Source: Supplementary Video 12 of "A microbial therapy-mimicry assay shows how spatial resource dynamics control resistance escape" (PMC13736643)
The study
The authors grow colonies of engineered budding yeast (Saccharomyces cerevisiae, strain yNA16) from single cells on agar, as a model of drug treatment in dense populations. Cells start out heat-sensitive: by design they divide at 30 °C and arrest at 35 °C. At random, a cell can switch irreversibly to a heat-resistant state that also changes its fluorescence. Raising the temperature to 35 °C is the "treatment"; 30 °C is the pause.

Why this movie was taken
It shows an example colony from one of several on/off schedules compared, here 9 h treatment and 18 h pause, repeated. Blue shows sensitive cells (red fluorescent protein, recoloured); yellow shows resistant cells (green fluorescent protein, recoloured). Single panel, wide-field fluorescence microscopy from above, one image every 30 min. The clock is in hours:minutes, from 00:00 (about 24 h after seeding) to 166:00. A grey outline of the image indicates the current treatment state. Scale bar 1 mm. Display colours were adjusted for viewing.

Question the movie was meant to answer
How do the sensitive and resistant parts of the colony change in size and position over time under this schedule?

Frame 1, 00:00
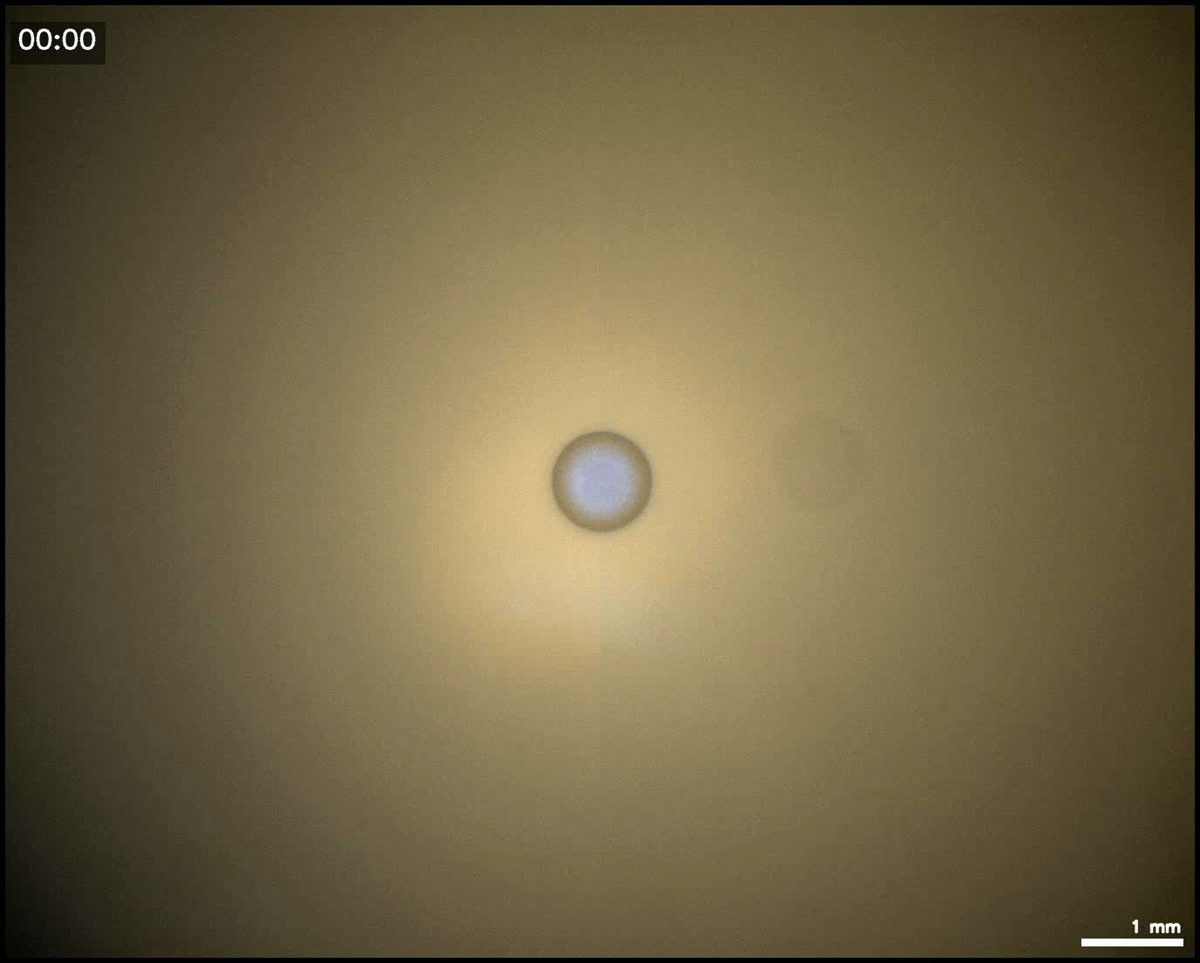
The system is a dome of budding yeast descended from one founder cell. In dense colonies like this, cells near the edge generally reach fresh nutrients and drive outward expansion, while buried cells slow as food runs short and neighbours crowd them. A lineage's success therefore depends on its position as well as its division rate. Here sensitive cells carry red fluorescent protein, divide at 30 °C and arrest at 35 °C. Rare random switching makes a cell and all its descendants heat-resistant and marked by GFP. The schedule of 9 h heat and 18 h pause tests whether resistant clones, favoured during treatment, escape to the edge, or whether sensitive cells regrowing in each pause keep them confined.

About 24 h after seeding, the founder's progeny already form a compact, nearly circular colony about 1 mm across, so growth has been roughly equal in all directions. The sensitive-cell reporter fills its centre, and no distinct GFP patch or sector is visible. The signal fades at the rim, probably because the dome thins there. The broad GFP-channel haze extends over bare agar, so it is background rather than resistant cells, and it could hide a few that have already switched.

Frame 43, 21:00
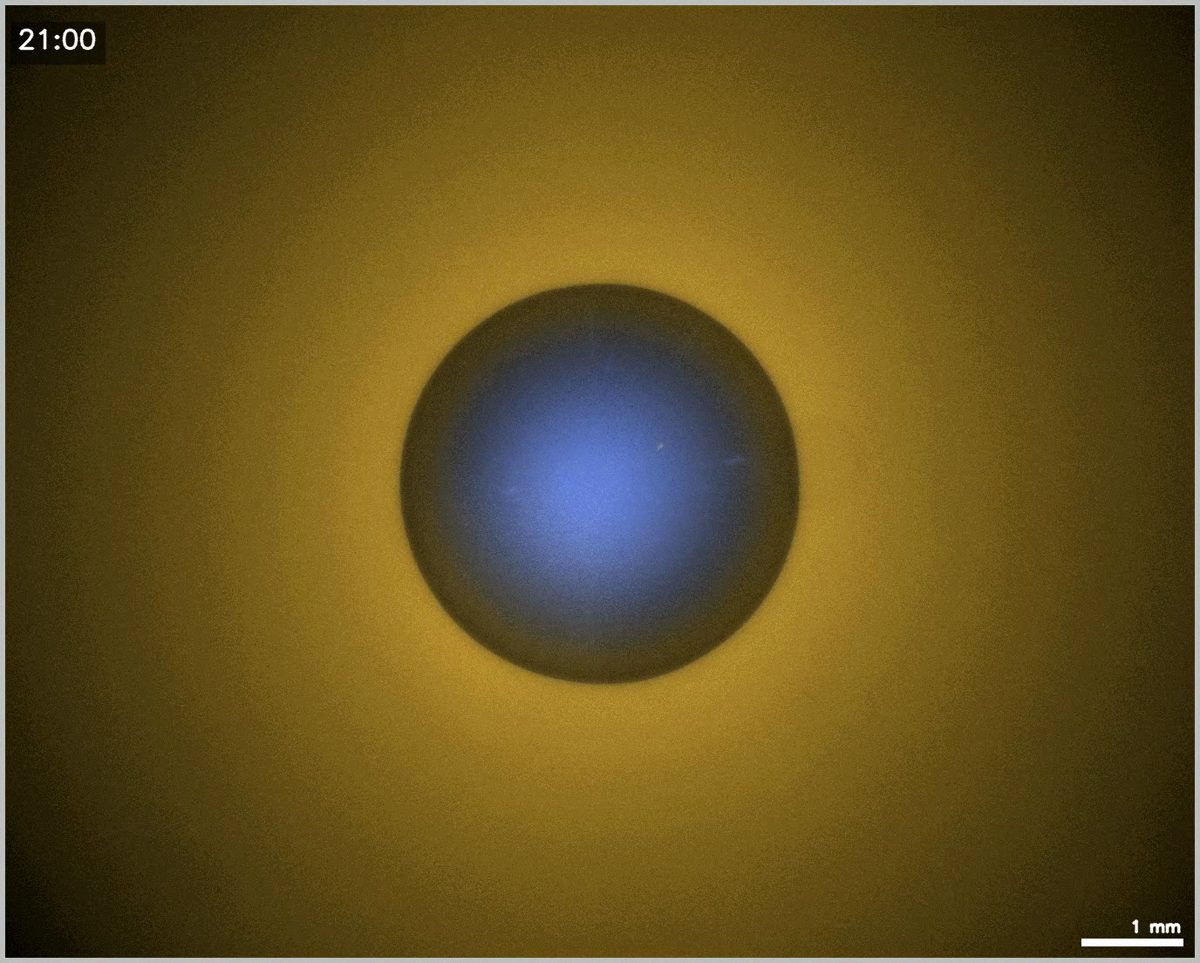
The sensitive population has driven this interval's expansion, first through 18 h at 30 °C and then, unslowed, into the first heat. The colony widened from about 1 to 4.0 mm and stayed nearly circular. Its radius grew at a roughly steady 0.07 mm per hour rather than accelerating, as expected when an outer growth layer of roughly constant width drives the advance. If every cell kept dividing, the radius would grow exponentially.

The outline marks heat from 18:00, yet the radius gained 0.07 mm per hour in the three heated hours too. Arrest at the front therefore lags the switch by at least 3 h, perhaps because the agar must warm and cells must reach their arrest point.

The sensitive-cell reporter is strongest in the middle and fades toward a dim, broad rim. The dome is probably thicker there, and young edge cells may also hold less mature fluorescent protein, so the dim rim does not mean that sensitive cells are missing. No resistant sector is visible; one tiny off-centre speck could be a switched clone, but it could equally be an artefact.

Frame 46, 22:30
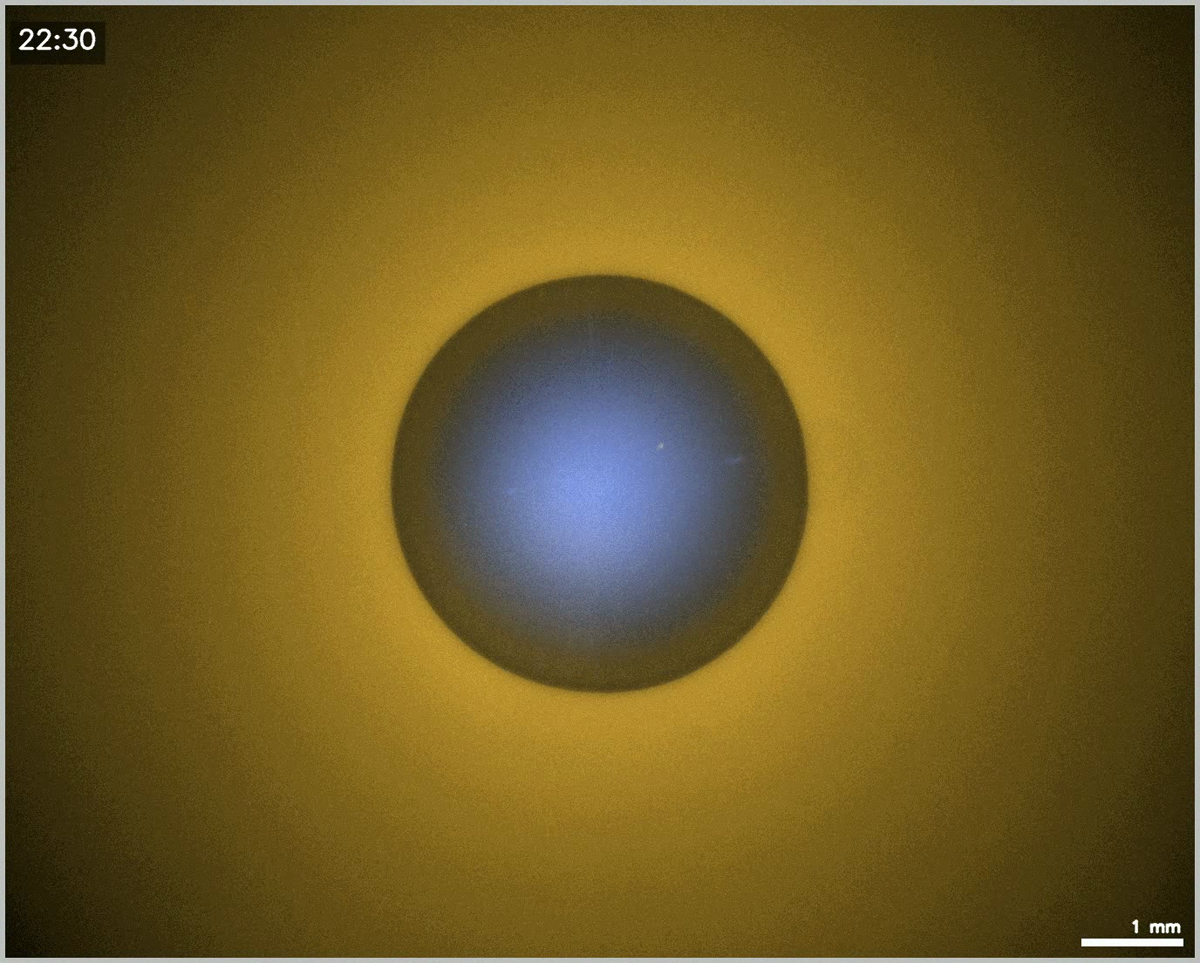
The sensitive population keeps advancing 4.5 h into the heat, but its front shows the first sign of slowing. The colony widens from about 4.0 to 4.2 mm and stays round. Its radius gains 0.06 mm per hour, down from about 0.07 in the preceding hours; averaged over many directions, the drop is small but consistent. A gradual onset is plausible: cells already committed to a cycle may finish it before arresting. In many temperature-sensitive yeast mutants, cells blocked in the cycle also keep enlarging for hours, which could push the edge outward without new divisions.

The sensitive-cell reporter still peaks in the interior, with no trend in its brightness beyond frame-to-frame fluctuation. No resistant sector breaks the rim. The off-centre speck stays put as the edge moves away, which would fit a small switched clone trapped in the crowded interior, but its lack of clear growth leaves an artefact equally possible.

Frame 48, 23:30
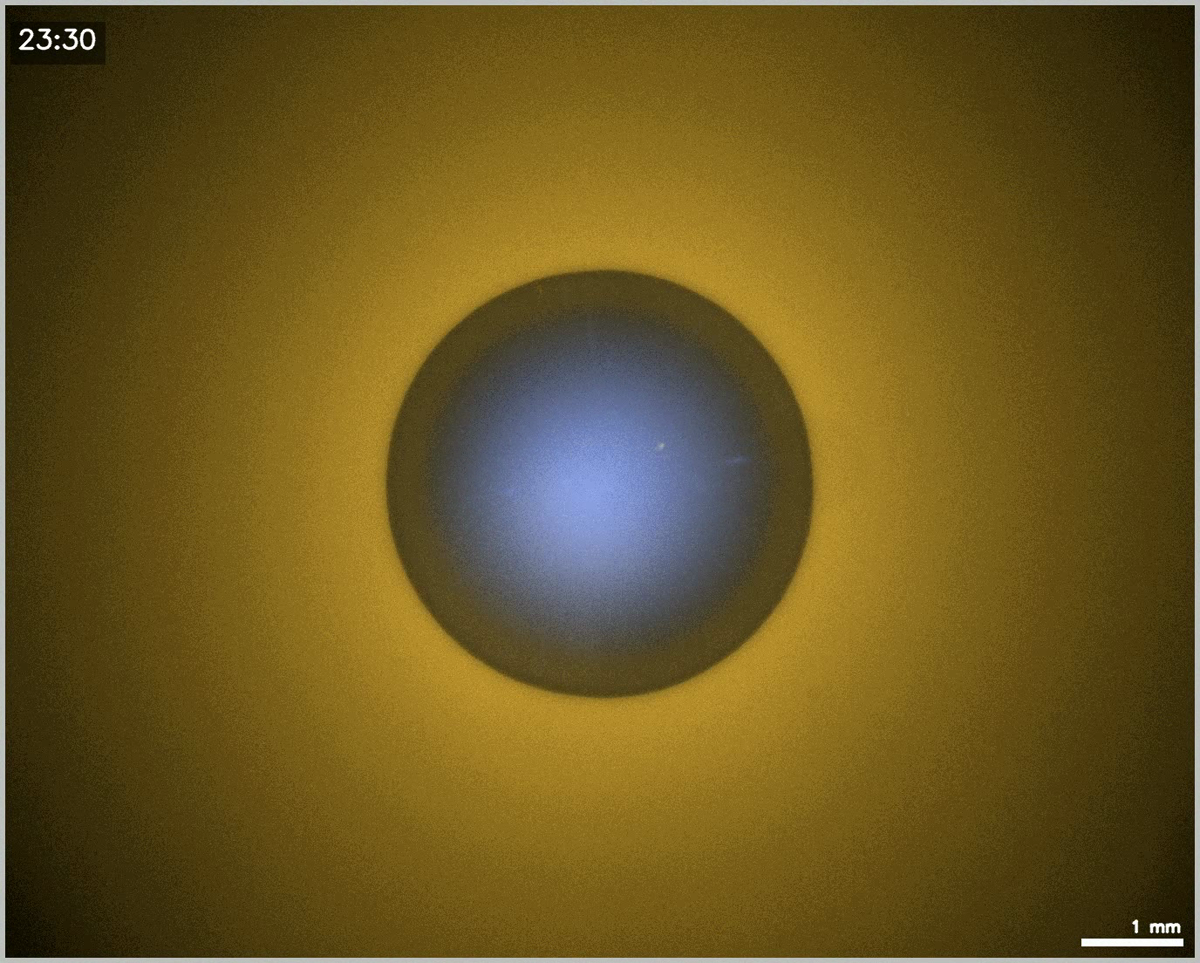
The sensitive front is now clearly losing speed: heat arrest is taking hold about 5 h after the switch. The colony widens from about 4.2 to 4.3 mm, a radius gain of just under 0.05 mm per hour, after 0.06 in the last interval and 0.07 before. An untreated colony from the same study keeps about 0.06 mm per hour at this age, so heat rather than nutrient depletion is the likely cause. The gradual decline fits an unsynchronised population whose edge cells reach their arrest point at different times, with continued cell enlargement perhaps adding to the remaining advance.

The front stays smooth and round, with no resistant bulge or sector. A faint GFP mark is just discernible about 0.2 mm behind the rim, probably the start of a switched clone close to open agar. The older interior speck has not clearly grown. The sensitive-cell reporter shows no change beyond flicker.

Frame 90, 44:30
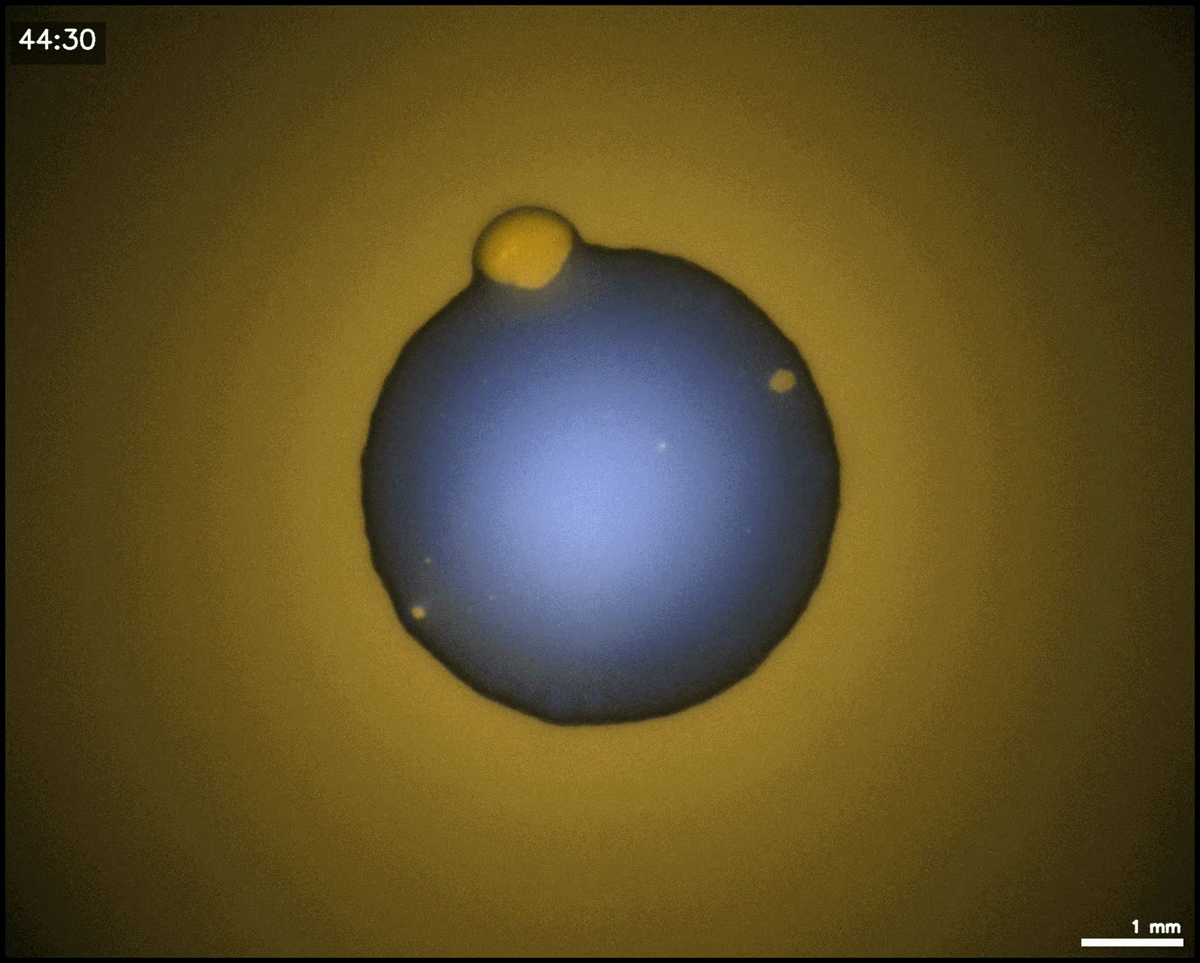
A heat-resistant clone at the rim has escaped while the sensitive front stalled. Heat ended after 27:00, yet the sensitive radius kept slowing, from about 0.015 mm per hour at that point to about 0.005 between 30:30 and 41:00. The pick-up after 41:00, to nearly 0.02, shows that arrested cells recover some 13 h into the pause. A colony of the same study kept in heat slows along almost the same course to 33 h, so the pause did nothing at first. An untreated colony keeps above 0.05 mm per hour throughout, and the clone's own vigour points the same way: general nutrient depletion did not cause the stall. From the faint rim mark of 23:30, the clone grows to nearly 1 mm wide and bulges about 0.5 mm past its neighbours.

A second GFP clone, visible from about 31:00, reaches only about 0.25 mm, just behind the rim, and a smaller, bright one lies near the opposite flank. Sensitive cells between them and the agar probably restrain both. The central speck still does not clearly grow.

The sensitive reporter now extends closer to the rim, perhaps because red protein matured in slowed cells or the edge thickened.

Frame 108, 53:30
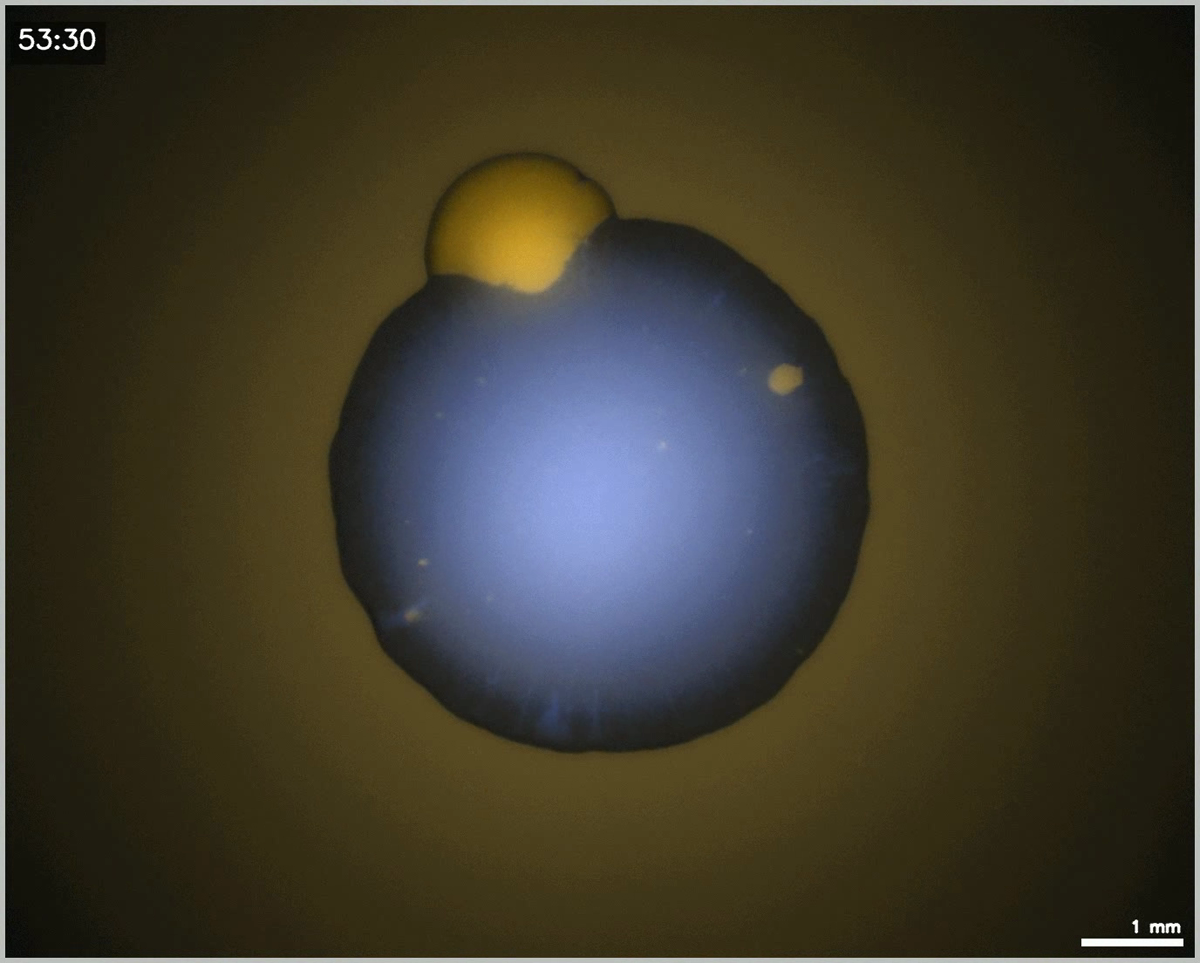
The sensitive population has recovered just as heat returns, so its fastest regrowth falls inside the treatment. Heat is on from 45:00, yet the sensitive radius speeds up to about 0.044 mm per hour near 48:00. From about 49:00 it slows steadily, to 0.02 in the last 90 minutes. Heat thus acts on the front with a lag of 3–4 h, as in the first cycle, and warmth may even speed cells before they arrest.

The escaped resistant clone still outpaces it. Its tip advances nearly 0.06 mm per hour, its width grows from 1.0 to 1.9 mm and its lead from 0.5 to 0.7 mm. Its inner border barely moves, so growth is outward onto fresh agar. The second clone only enlarges from about 0.26 to 0.33 mm while the rim recedes from 0.3 to 0.5 mm beyond it: regrown sensitive cells have buried it.

The small clone on the opposite flank fares worse. Its GFP peaks by about 46:00–48:00, then falls by half as the rim moves away and a bright streak of sensitive cells spreads across it, probably overgrowing it.

The dim rim widens again, as expected if young sensitive cells carry little mature reporter or form a thin edge. Other bright radial streaks there may be distinct sensitive lineages.

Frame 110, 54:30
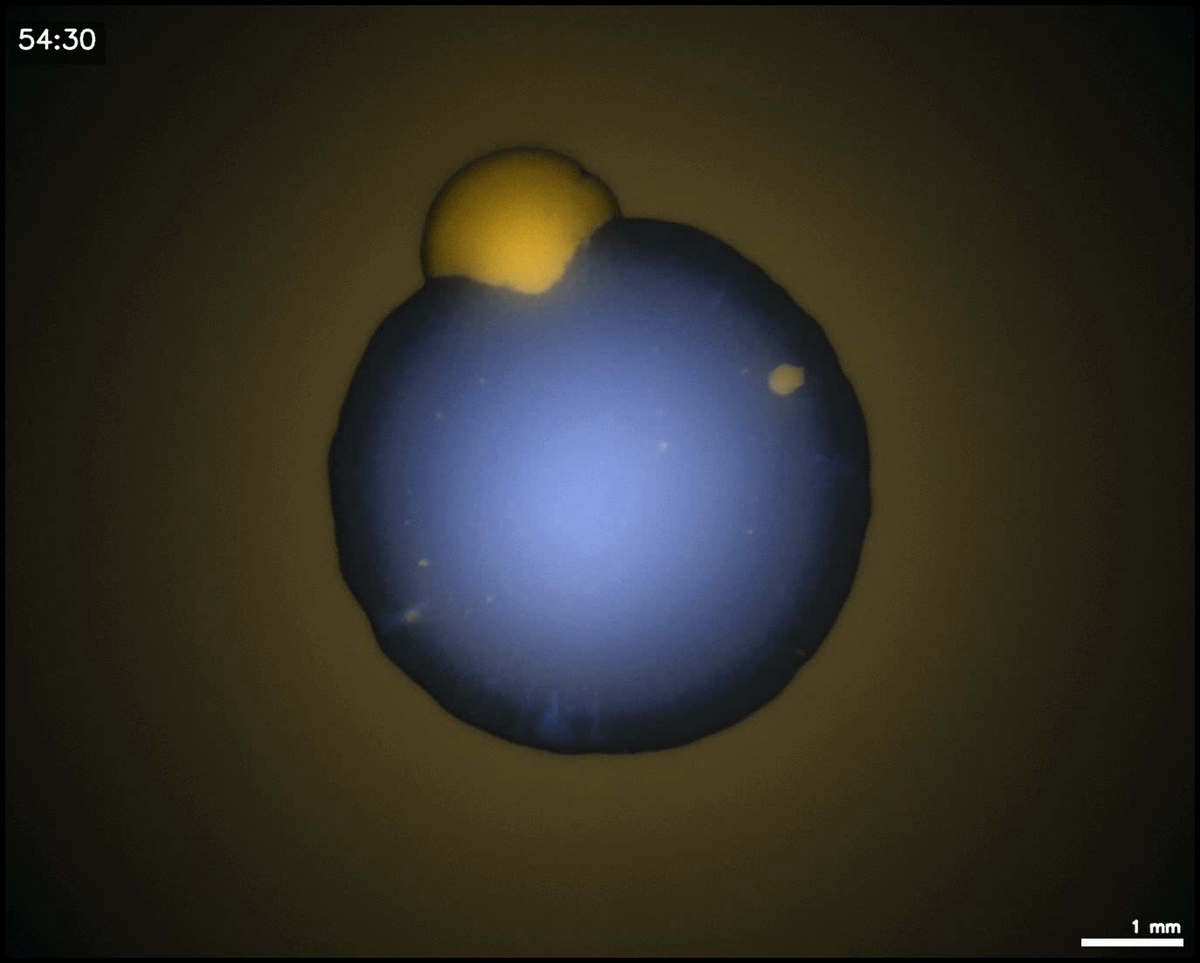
The sensitive population has now almost stalled, just as the heat ends. Its radius gains only about 0.02 mm in this hour, roughly half the rate seen for most of the treatment, although such a small advance is near the measurement limit. The outline disappears after 54:00, so the pause has just begun and cannot yet explain any change in growth. Arrest therefore seems to build up late in the 9 h heat, and if the first cycle is a guide, it will outlast it.

The escaped resistant clone shows no such slowing. Its tip advances about 0.05 mm and its width grows from roughly 1.9 to 2.0 mm, while its inner border stays still. Resistant cells at the free edge probably still have ample nutrients, so local starvation is unlikely to explain the sensitive slowdown.

The buried clone and smaller interior GFP specks do not measurably grow. A brief GFP-channel brightening at 54:00 also covers bare agar and vanishes, so it is optical, not mass switching.

